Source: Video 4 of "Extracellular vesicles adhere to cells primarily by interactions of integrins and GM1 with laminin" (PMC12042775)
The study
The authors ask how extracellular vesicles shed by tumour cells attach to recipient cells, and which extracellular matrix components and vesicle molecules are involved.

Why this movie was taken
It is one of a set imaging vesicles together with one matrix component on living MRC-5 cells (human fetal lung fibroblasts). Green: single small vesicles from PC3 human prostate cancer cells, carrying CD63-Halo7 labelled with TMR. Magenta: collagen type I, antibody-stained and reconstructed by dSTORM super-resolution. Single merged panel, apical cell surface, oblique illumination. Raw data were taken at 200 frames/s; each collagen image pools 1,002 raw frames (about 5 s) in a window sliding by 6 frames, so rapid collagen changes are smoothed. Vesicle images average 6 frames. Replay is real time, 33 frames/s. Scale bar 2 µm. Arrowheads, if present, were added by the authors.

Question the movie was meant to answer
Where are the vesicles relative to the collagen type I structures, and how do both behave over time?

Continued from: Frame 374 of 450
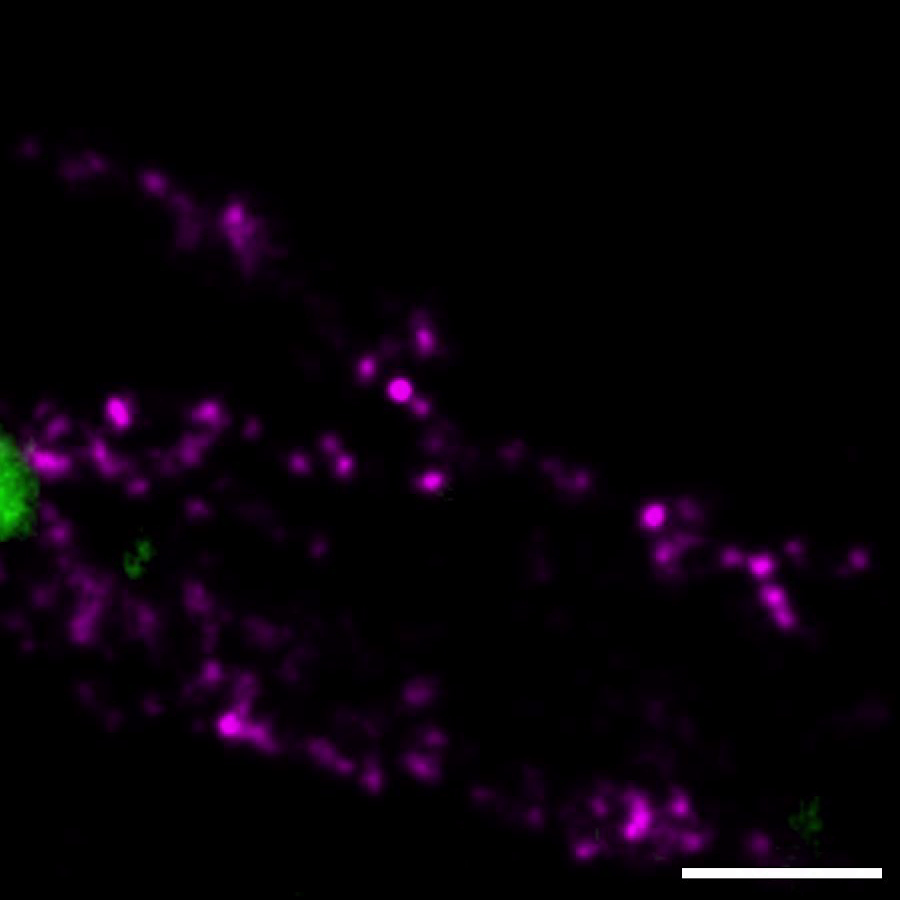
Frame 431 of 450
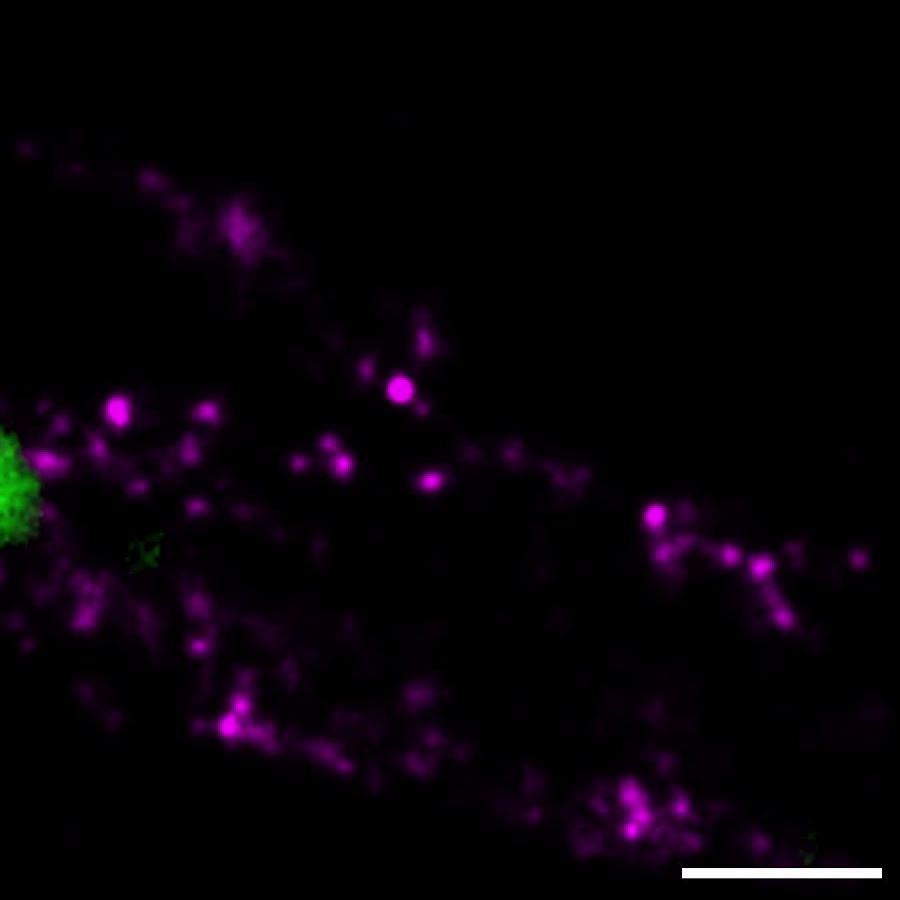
The fibroblast surface still holds the vesicle between the strands over this 1.7 s. Its CD63 signal almost disappears about two-thirds of the way through, then returns and ends roughly 0.1 µm from where it began, with clear collagen still about half a micrometre away. The far-end vesicle fades and recovers weakly within about 0.3 µm of its first site, then drops below detection as the interval ends.

The central vesicle flickers beside its collagen spot for only the first 0.4 s and then stays dark, apart from the faintest specks, for the remaining 1.3 s. This outlasts its earlier dark spells, so complete dye loss or release becomes more plausible. The collagen spot remains; if the vesicle was released, the collagen did not visibly go with it.

About 0.4 s in, a much brighter CD63 body sweeps past the far-end site and is gone within about 0.1 s, smeared along its path. It is probably a free vesicle passing through focus rather than a recovery of the held one, and it does not stay. A dimmer visitor appears as briefly below the lower strand near the end.

The collagen strands keep their course with about a third of the localisations replaced. Several weaker stretches dim while the compact spots persist, probably because fewer antibody dyes are blinking, rather than because matrix is being lost.

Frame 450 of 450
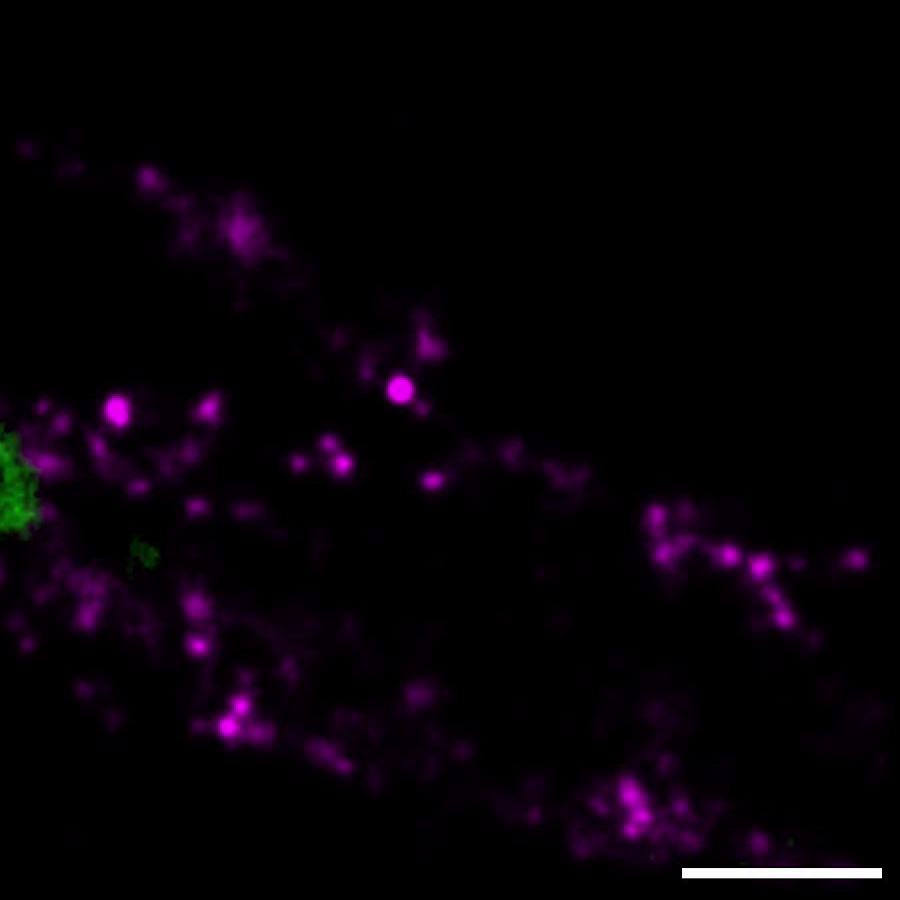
The vesicle between the strands is still held at the fibroblast surface as the movie ends. Over this last 0.6 s its CD63 signal shrinks, partly recovers and dims again, but stays within roughly 0.1 µm of one site, about half a micrometre from clear collagen. After about 9 s of such confinement, a persistent tether is likely, though its identity is not visible here.

The central vesicle remains dark, now for about 2 s, and the far-end one is reduced to isolated specks. Neither is seen departing, and both declined in place first, so dye loss is more likely than release, though release is not excluded.

The collagen scaffold keeps its layout and has shifted as a whole by only about 60 nm since the first footage. One compact spot dims sharply although only about 11% of the localisations were replaced, as expected if a burst of antibody-dye blinks left the window.

Overall, the vesicles are held among the collagen I strands but are no closer to clear collagen than random points among them would be, apart from the central one, which acquired a collagen spot on its flank. This fits another matrix component or a membrane receptor as the usual tether, but does not exclude collagen contact.

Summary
Lung fibroblasts carry collagen I on their surface, and vesicles shed by PC3 tumour cells can be held there by matrix, membrane receptors or both. Footage is seen from about 4.6 s (frame 151), after the title card, to 13.6 s. The collagen forms beaded strands whose layout persists even after about 5 s, when the pooled localisations have been fully replaced, and which shift together by only about 60 nm, so the scaffold is stable over seconds. Individual spots brighten or fade, probably through antibody-dye blinking.

The four marked vesicles are held in place. A free vesicle seen beyond the strands steps 0.6 to 1.1 µm per 30 ms (frames 273 to 277), whereas the marked ones step less than 0.1 µm. The one between strands stays within roughly 0.2 µm for 9 s. All four flicker and lose signal overall. The one in the strand gap drops sharply at 7.4 s and is lost by about 9 s; the central one drops to traces at 9.6 s and is dark after 11.8 s; the far-end one ends as specks. None is seen departing. Marked vesicles in the companion laminin and fibronectin movies also lose signal, so dye loss is likelier than release, although an unmarked body at the field edge does not fade steadily.

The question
The movie answers this partly. At the start the marked vesicles lie about 0.25 to 0.8 µm from clear collagen I, no closer as a group than random points among the strands, which lie about 0.3 µm away (frame 151). They carry white arrowheads, which the companion movies use for vesicles apart from the matrix; in the laminin movie, three marked vesicles start on or touching laminin. In other work, vesicles from a melanoma line preferred laminin to collagen I on glass [PMC13276562]. The exception here is the central vesicle, which later has a collagen spot on its flank, with centres about 0.1 µm apart (frames 302 and 317). Both vesicles and scaffold are largely immobile over seconds. Four marked vesicles, diffraction-blurred spots and incomplete antibody access mean that the movie can neither prove nor exclude direct collagen binding.

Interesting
1. *A vesicle is held away from visible collagen.* The one between strands stays confined for 9 s, about half a micrometre from clear collagen, which could mean tethering by laminin, fibronectin, a proteoglycan or an anchored receptor. Confinement is fairly certain; the tether's identity is a guess. Image those components with vesicles, and block integrins or digest each matrix component.

2. *Unmarked vesicles return to the same places.* One signal beside the lower strand reappears for more than 4 s within a few tenths of a micrometre (frames 151, 183, 244, 265, 298), and another beside the upper strand recurs at one spot for about 3 s. They could be single vesicles on long, loose tethers moving through focus, blinking dyes, or a site that successive vesicles visit. The recurrence is clear, the cause is not. Track vesicles in three dimensions, with a brighter membrane dye and vesicles fixed to glass for comparison.

3. *A collagen spot grows beside the central vesicle as it dims, and outlasts it (frames 270 to 450).* It begins to rise while the vesicle is still bright, so uncovering of a hidden site is unlikely. It dims near frame 437, one pooling window after that rise, as bursts of antibody-dye localisations would. Confidence is moderate, from one case. Test whether collagen localisations near many vesicles change with their arrival or loss, against random positions and vesicle-free cells.

